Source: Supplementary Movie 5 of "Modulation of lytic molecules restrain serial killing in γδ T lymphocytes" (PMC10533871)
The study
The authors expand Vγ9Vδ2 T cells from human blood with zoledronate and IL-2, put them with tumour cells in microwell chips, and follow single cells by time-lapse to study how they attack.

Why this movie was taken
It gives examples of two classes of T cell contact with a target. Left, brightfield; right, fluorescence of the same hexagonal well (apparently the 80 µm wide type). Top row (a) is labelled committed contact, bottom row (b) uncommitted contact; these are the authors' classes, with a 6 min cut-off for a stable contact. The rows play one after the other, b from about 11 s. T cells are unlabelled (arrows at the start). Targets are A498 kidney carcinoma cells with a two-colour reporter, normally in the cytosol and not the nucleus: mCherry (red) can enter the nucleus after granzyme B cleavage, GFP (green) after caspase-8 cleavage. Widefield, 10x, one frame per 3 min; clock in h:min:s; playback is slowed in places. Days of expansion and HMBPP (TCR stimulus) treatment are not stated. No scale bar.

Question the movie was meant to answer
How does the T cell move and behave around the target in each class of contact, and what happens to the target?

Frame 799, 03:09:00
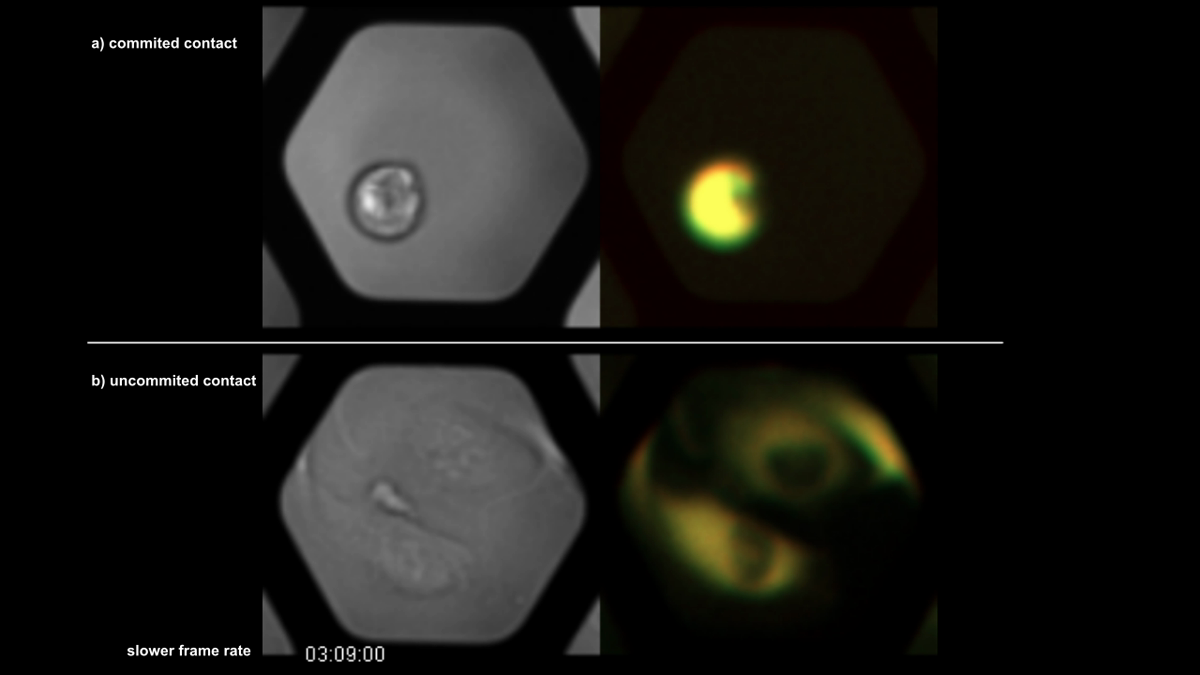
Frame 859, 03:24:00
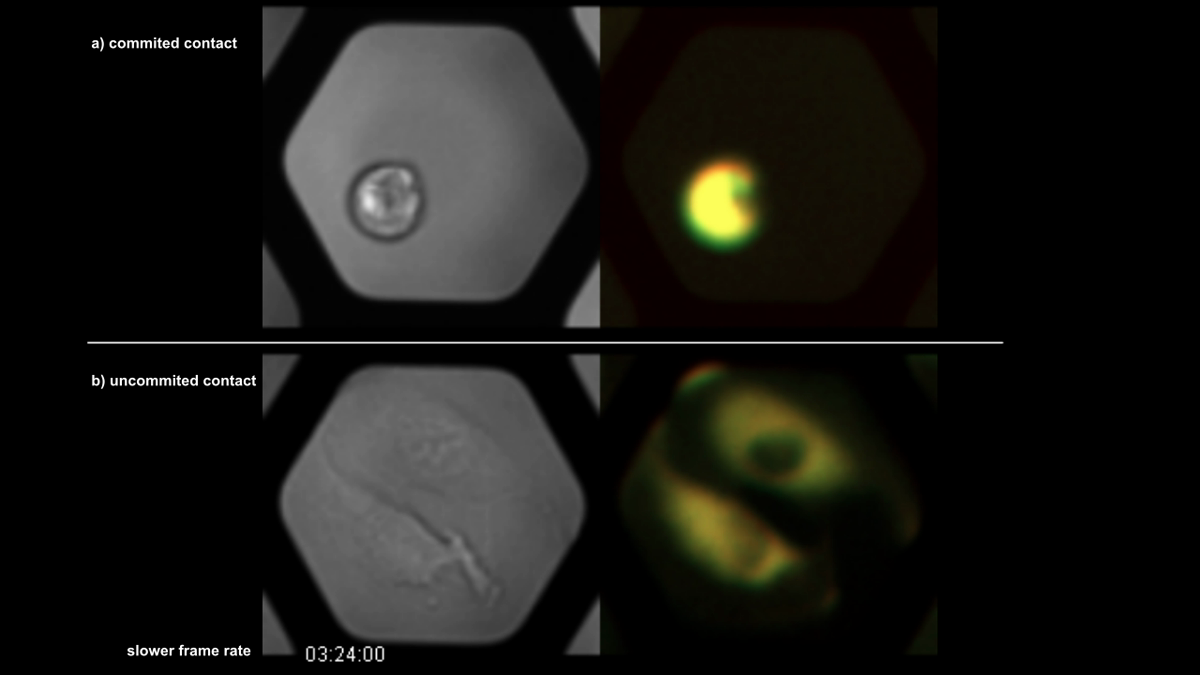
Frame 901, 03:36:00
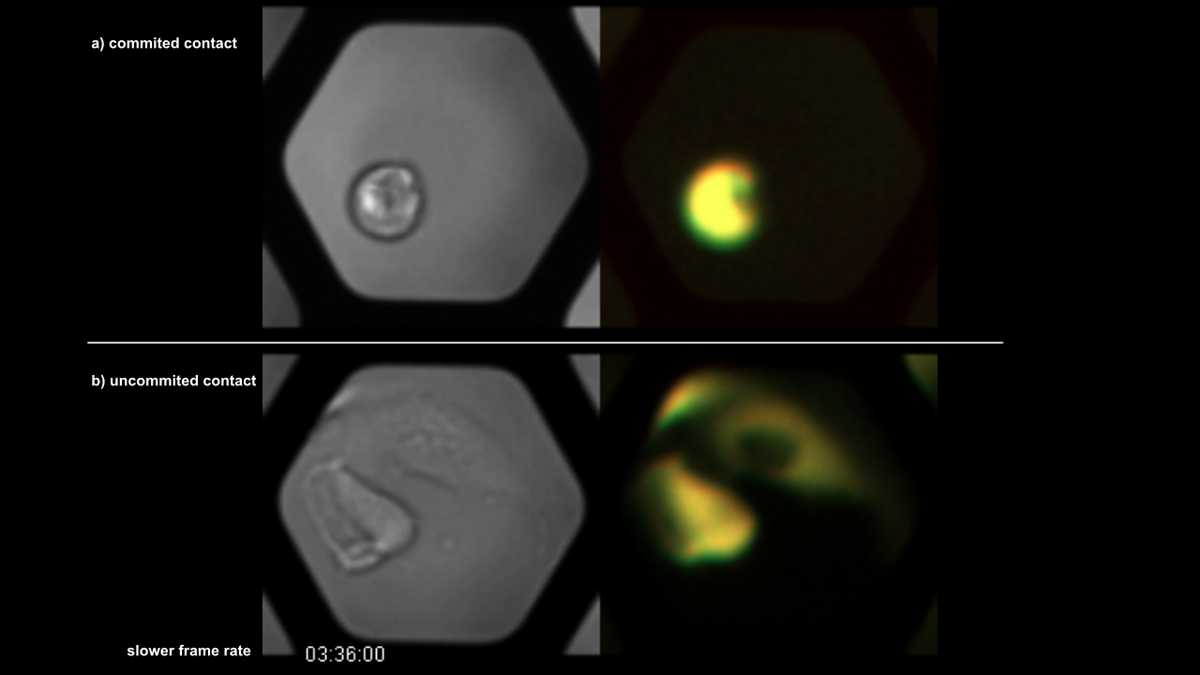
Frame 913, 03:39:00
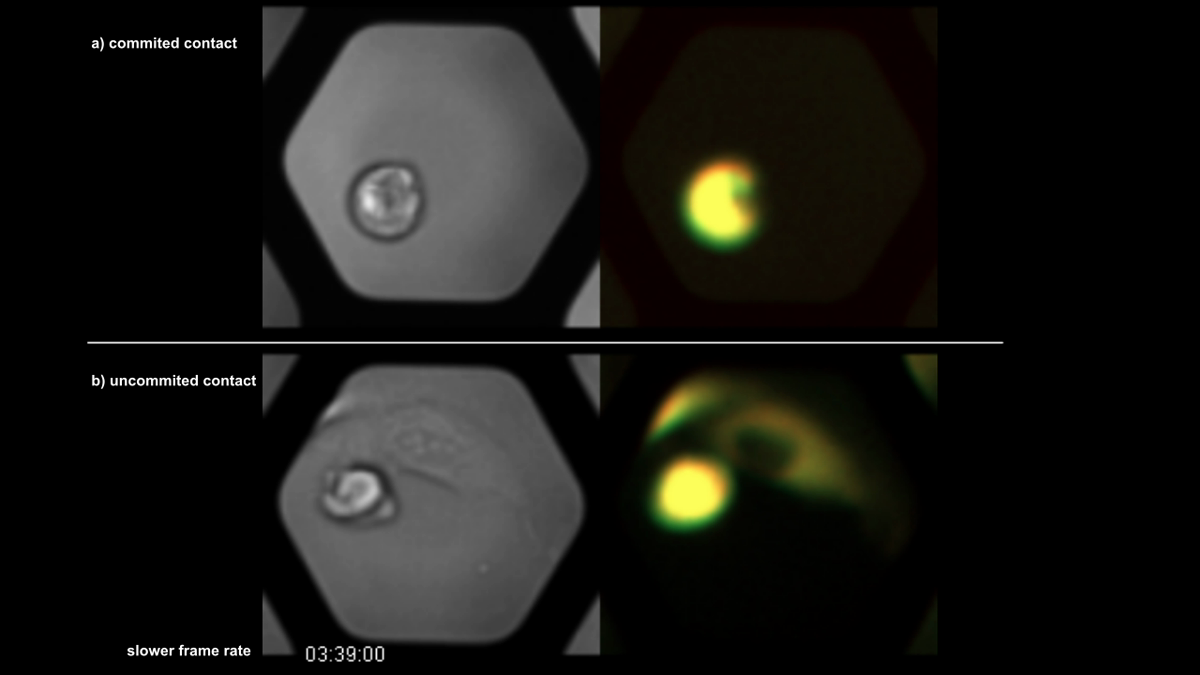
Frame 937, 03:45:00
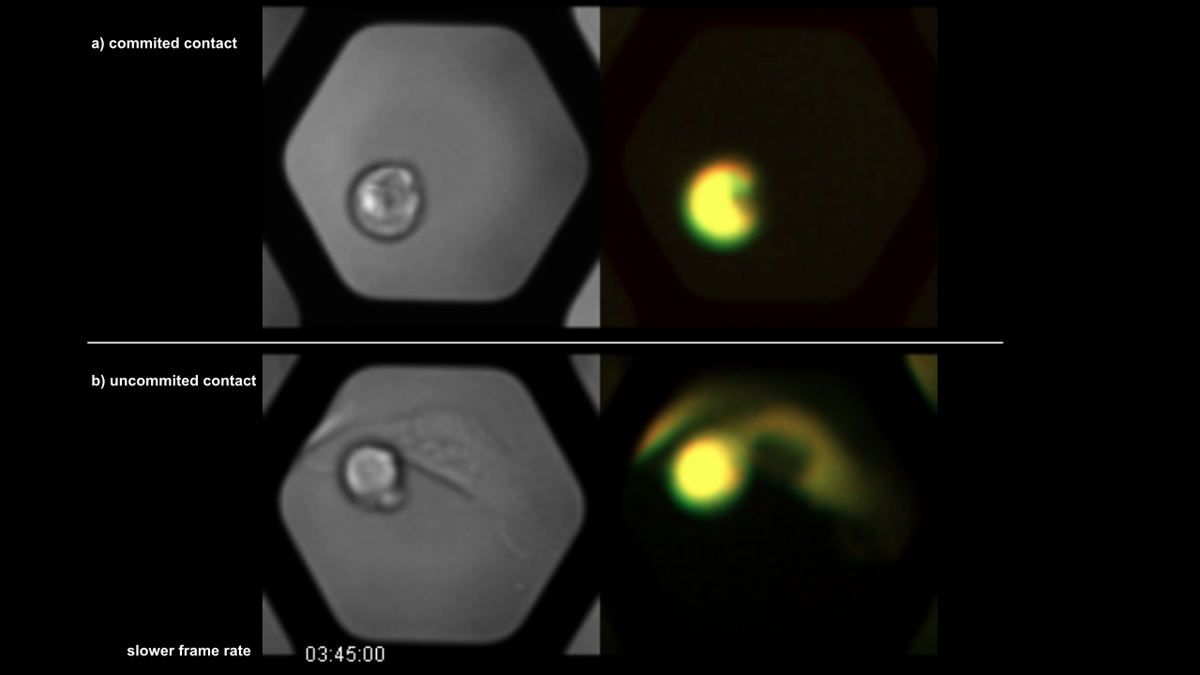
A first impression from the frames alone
Target collapses beside a T cell that never stopped moving. Seen: from about 3:00 the T cell slides along this cell's edge, changing shape and covering about 30 µm in 15 min (3:09-3:24). The thin margin vanishes at 3:27-3:30 and the cell is a ball by 3:39, while the neighbour stays spread. Known: arrest and a stable synapse usually accompany killing, but motile synapses (kinapses) and additive sublethal hits are described in other killer lymphocytes. Inference: this may be killing on the move, or the sum of earlier brief touches (2:06-2:12, then from 3:00), so contact stability may not be the step that decides lethality. One event cannot exclude spontaneous or mitotic rounding.

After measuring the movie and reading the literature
Tumour cell dies under a still-crawling T cell
In one well, a kidney tumour cell pulled in and stayed round while a killer T cell kept crawling along its edge, which is the event the authors chose this movie to show and had already counted across many kills.

What is untested comes first: one collapse was seen, in one well, without a death marker, a blocker or a viewable well lacking T cells. Cause and pathway are inferred.

A γδ T cell wanders for three hours, passes between two carcinoma cells at about 2:03-2:15 without visible effect, and returns at 3:00. It is identifiable at the lower cell's edge in 9 of 9 images to 3:24, folding, stretching and sliding about 33 µm between 3:09 and 3:24. The reader's distance is right. 'Never stopped' is slightly too strong: by eye it moved 0.5 µm between 3:15 and 3:18, although its outline changed, and an automatic centroid gives about 6 µm. No hold longer than 6 min is seen. From 3:27 to 3:33 the T cell cannot be told with certainty from the folding target.

The target's thin margin goes between 3:27 and 3:30 and the cell is a ball by 3:39. It neither divides nor respreads in the next 81 min, and the neighbour stays spread. This argues against mitosis and a well-wide insult.

Two measurements weaken any finer story. The target brightened from 3:00, but only values from 3:21 exceed what it had shown earlier. Its nuclear ratio rose in both colours, but the surviving neighbour gave similar values at 3:06, so no reporter class can be assigned. The same measurement did detect the paper's granzyme B and caspase-8 examples.

In 1 of 3 other movies opened, a caspase-8 death develops while T cells roam (Movie 1B). In Movie 2A a moving T cell kills nothing in almost 16 h. Motile contact is compatible with killing but is not sufficient.

The finding is the authors' own. The movie's caption says the target is killed without long contact or commitment, and the text likens such contacts to kinapses. Figure 3i shows that in untreated day-4 cultures all caspase-8 and most unidentified kills were uncommitted, while most granzyme B kills were committed. Spontaneous death was below 1% without T cells, which addresses the reader's caveat at population level. That stability does not decide lethality therefore holds only in part, by pathway and stimulus. Motile scanning by NK cells and additive damage by CTL are relatives.

An additive effect of the earlier touch is not excluded, but no change was measured to 2:51. Whether total contact time predicts death needs many wells and a damage sensor. Overall: real, essentially correctly described, already reported and plotted.

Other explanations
Rivals 1 and 2 can be true together with the best explanation.
1. An earlier touch (about 2:03-2:15) contributed, additive damage: about 20%. For: the T cell passed between the two cells; additive cytotoxicity is known for CTL. Against: the target stayed spread and its ratios stayed at baseline to 2:51; the neighbour on the same path survived. Reporter ratios would not show every sublethal hit.
2. A brief synapse between images, at 3:15-3:18, or tethering at the tip at 3:21-3:33: about 25%. For: 0.5 µm by eye in one interval, persistent tip contact. Against: outline changes in every image. Test needed: 10-20 s imaging; cannot be run.
3. Mitotic rounding: about 4%. Against: nucleus visible until about 3:27, one margin pulled in asymmetrically, no division or respreading in 81 min.
4. Spontaneous death: about 4%. Against: <1% without T cells in the paper. Not testable in these movies.
5. Artefact (focus, drift, splice): about 1%. Well and neighbour are stable, clock steps regular.

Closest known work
Nearest: PMC10533871 (source, opened): same event, same conclusion, quantified. Nothing in the first reader's main claim is left as new.
PMC3945532 (opened): activated NK cells in microwells show 'motile scanning' during conjugation (25% of conjugates); different lymphocyte, significance left open.
PMC8410835 (opened): CTL kill solid tumour cells by adding sublethal hits from transient contacts; multiple CTL with damage sensors. Here one T cell, no sensor.
PMC5775504 (opened): durable T cell contacts without a stable synapse; on stimulatory surfaces, not killing.
PMC4011687 (opened): CTL motility and keratinocyte killing; prolonged attachment needed except with strong activation or much antigen.
PMC7793284 (abstract only): models of killing after multiple CTL contacts.

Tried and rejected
Reporter class from nuclear ratios: the neighbour's ratio fluctuates as much (0.60/0.57 at 3:06), so the target's two-colour rise is rejected as evidence of cleavage or leakage. Early brightening as a sign of response: rejected before 3:21 because earlier values reached 97. The baseline tracker places the nucleus differently from a check (0.41/0.53 at 2:51 versus 0.49/0.56 at 2:54). Values before about 0:50 (cytosolic red up to 198) are contaminated by the bright cell edge and unused. Whole-panel thresholding gave no target area. Automatic T cell centroids are too rough to decide 3:15-3:18.

